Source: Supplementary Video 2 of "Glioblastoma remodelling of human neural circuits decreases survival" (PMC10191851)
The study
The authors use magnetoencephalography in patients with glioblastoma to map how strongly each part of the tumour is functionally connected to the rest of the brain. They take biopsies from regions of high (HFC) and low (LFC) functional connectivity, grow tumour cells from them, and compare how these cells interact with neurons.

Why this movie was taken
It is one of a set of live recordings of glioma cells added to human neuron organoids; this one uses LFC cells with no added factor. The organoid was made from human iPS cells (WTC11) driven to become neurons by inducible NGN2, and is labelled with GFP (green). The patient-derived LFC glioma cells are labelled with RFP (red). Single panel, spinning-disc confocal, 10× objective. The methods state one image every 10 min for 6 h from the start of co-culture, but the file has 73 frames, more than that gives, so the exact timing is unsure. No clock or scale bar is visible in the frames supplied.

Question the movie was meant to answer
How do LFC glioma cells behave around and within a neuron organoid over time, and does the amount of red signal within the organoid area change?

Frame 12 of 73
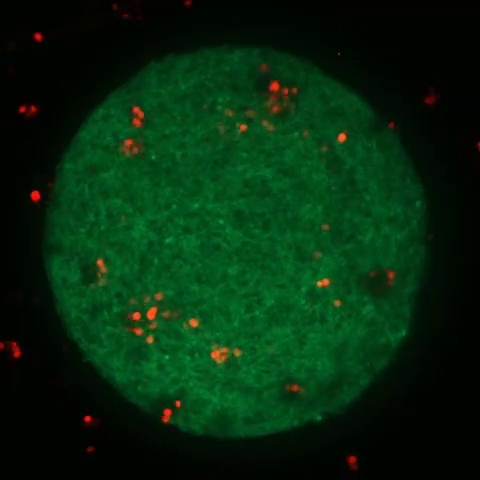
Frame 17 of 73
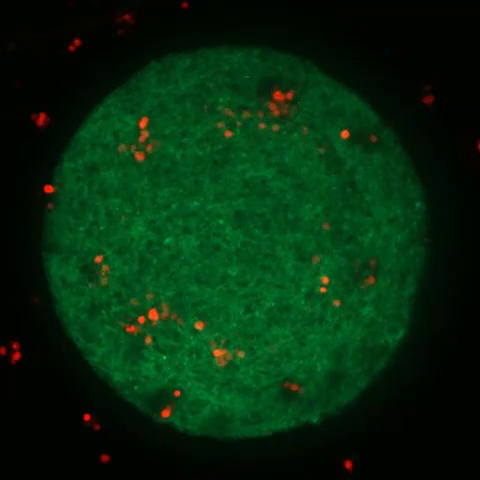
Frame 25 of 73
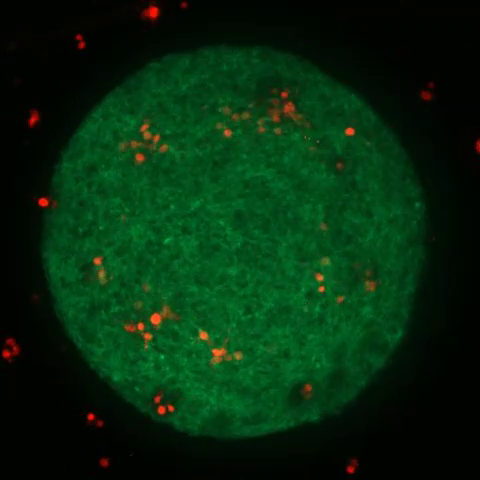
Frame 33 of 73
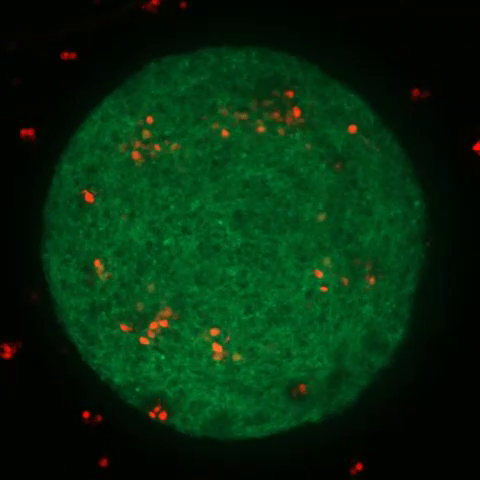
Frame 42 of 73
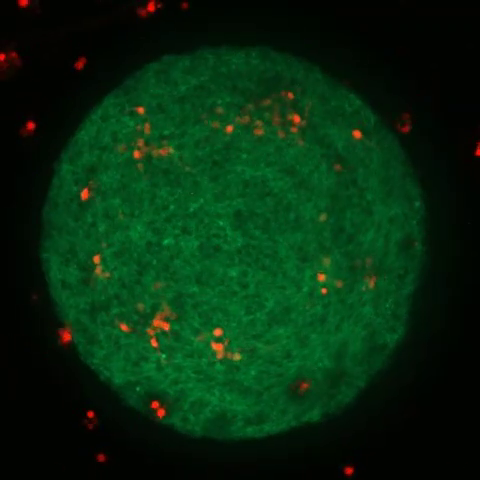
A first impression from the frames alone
Glioma cells settle in a ring and leave the organoid's centre almost free for the whole movie. The frames show nearly all settled RFP cells in groups partway between rim and centre, with almost none arriving in the middle. The earlier summary measured a tenth or less of the RFP in the inner quarter of the area, and companion HFC and TSP-1 movies also have sparse centres. Inference: cells rolling down a curved well wedge where the gap under the organoid narrows, so geometry rather than biology may set where tumour cells meet neurons. Poorer adhesion at the centre, or a focal plane that misses cells there, are alternatives. If geometry is the cause, RFP area over the organoid partly measures delivery.

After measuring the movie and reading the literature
Tumour cells ring the organoid; its centre stays empty
In all three films of this paper, glioma cells lie in a broken band between the edge and the middle of the neuron ball and very few are seen in the middle, from the first image onward, which may reflect how the cells are delivered rather than tumour biology, though no film tests that.

When glioma cells meet a round neuron organoid in these films, they lie in a broken band between rim and middle, and the middle is nearly empty. What causes this is not shown: no film contains beads, depth information or a second well shape.

The pattern occurs in 3 of 3 organoids. At frame 1, within 0.4 of the radius, there are 0 of 35 LFC spots, 0 of 101 HFC spots and 2 of 64 in LFC+TSP-1, where random placement of clumps predicts about 6, 16 and 11. By the last frame the counts are 1 of 60, 3 of 197 and 6 of 188. Because cells clump, significance depends on grouping: with loose grouping 4 of 9 tests exceed p = 0.05, including late LFC frames. The HFC movie and the repetition carry the case. The empty centre is present at frame 1, not from frame 12; the early frames only fill the band.

A centre so sparse under three treatments points first to how cells arrive. The evidence is mixed. In HFC, inward movement slows steeply towards the hole's edge, but this is clear in only one of three movies. Outer cells in LFC and TSP-1 are flanked by dim green, as if beneath the surface, but HFC shows this weakly. The proposed wedging under the organoid predicts that larger clumps stop further out; none of nine tests found that, and a rigid ball would leave room for about two cells there. The time before frame 1 is unknown.

Can a cell be seen in the centre? One HFC cell crawled from 0.45 to 0.12 of the radius and stayed detectable, but grew paler and blurred. So the centre can be entered, and some deeper cells might be missed.

The paper prints the ring in Fig. 2f without comment in the passages read, and scores all red inside an outline of the organoid. In these single movies that signal is 3.7 times higher in HFC than LFC at frame 1. From frame 1 to 73 it rises 2.0-fold in LFC, 2.0-fold in HFC and 3.5-fold in TSP-1; from frame 6 it rises 1.3-, 1.4- and 2.0-fold. The larger TSP-1 rise is not explained by a common delivery rate. The published conclusion is not tested by one movie per condition.

Cells added later are known to encircle a spheroid in concave wells (PMC10419262). Beads, z-stacks and flat wells would decide the cause here.

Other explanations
(a) Cells at the centre missed because of depth or focal plane: about 20%. For: one projected view; the single cell followed into the HFC centre becomes paler and more blurred as it goes in, so deeper central cells could fall below detection; HFC gains faint central spots at threshold 20. Against: that cell is still detected (smoothed red 66-90, threshold 35); threshold 20 finds at most 4 central spots in any sampled frame; green is strong at the centre. Cells on top or deep inside cannot be excluded.
(b) Centre less adhesive, or cells favour the periphery: about 12%. For: settled cells mostly stay put. Against: at least 1 HFC cell crosses from 0.45 to 0.12R over frames 1-73, 1 LFC cell goes from 0.45 to 0.37R, and a few TSP-1 cells lie at 0.26-0.35R. This shows only that crossing is possible.
(c) Chance clumping: about 8% as the whole account. For: 4 of 9 loosely grouped tests above 0.05. Against: HFC frame 1, 0 observed against 15.5 expected, p<0.0025, and the same direction in 3 of 3 movies.

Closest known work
Nearest opened: PMC10419262 (passages). A second batch of cells added to a spheroid in concave agarose wells attaches to it or forms satellites encircling it, and well shape matters. Same: later-added cells gather round a spheroid. Different: tumour or endothelial cells on tumour spheroids; in the passages read, no empty central zone seen in projection. PMC10061278 (opened, passages): plates tilted to make glioma spheroids touch organoids; no radial pattern in the passages. PMC8225809 (opened, passages): image-based immune infiltration of spheroids; no central hole in the passages. PMC5662085 (opening only): flat, round and V wells compared. PMC7796078 (opening only): limited light penetration in spheroids. Left as new: the measured sparse centre in these 3 organoids and its bearing on this paper's 2D score.

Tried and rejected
Size wedging: no correlation in 9 of 9 tests; larger maximum objects further out follow crowding. Spot-level binomial p-values down to 1e-13 rejected because cells clump, and replaced by the clump-randomised test (400 draws, so p below 0.0025 is unresolved). The first clump test gave no output. Hole centred on image rather than organoid: not separable, offsets 0.02-0.11R. LFC inward drift: within noise in most bins. Automatic tracks break often (529 tracks, 67 of 20 frames or more in LFC), so only averages and the HFC track checked by eye are relied on. No exact duplicate frames in the main movie. My earlier remark about absence of flicker at the hole edge was not measured and is withdrawn.

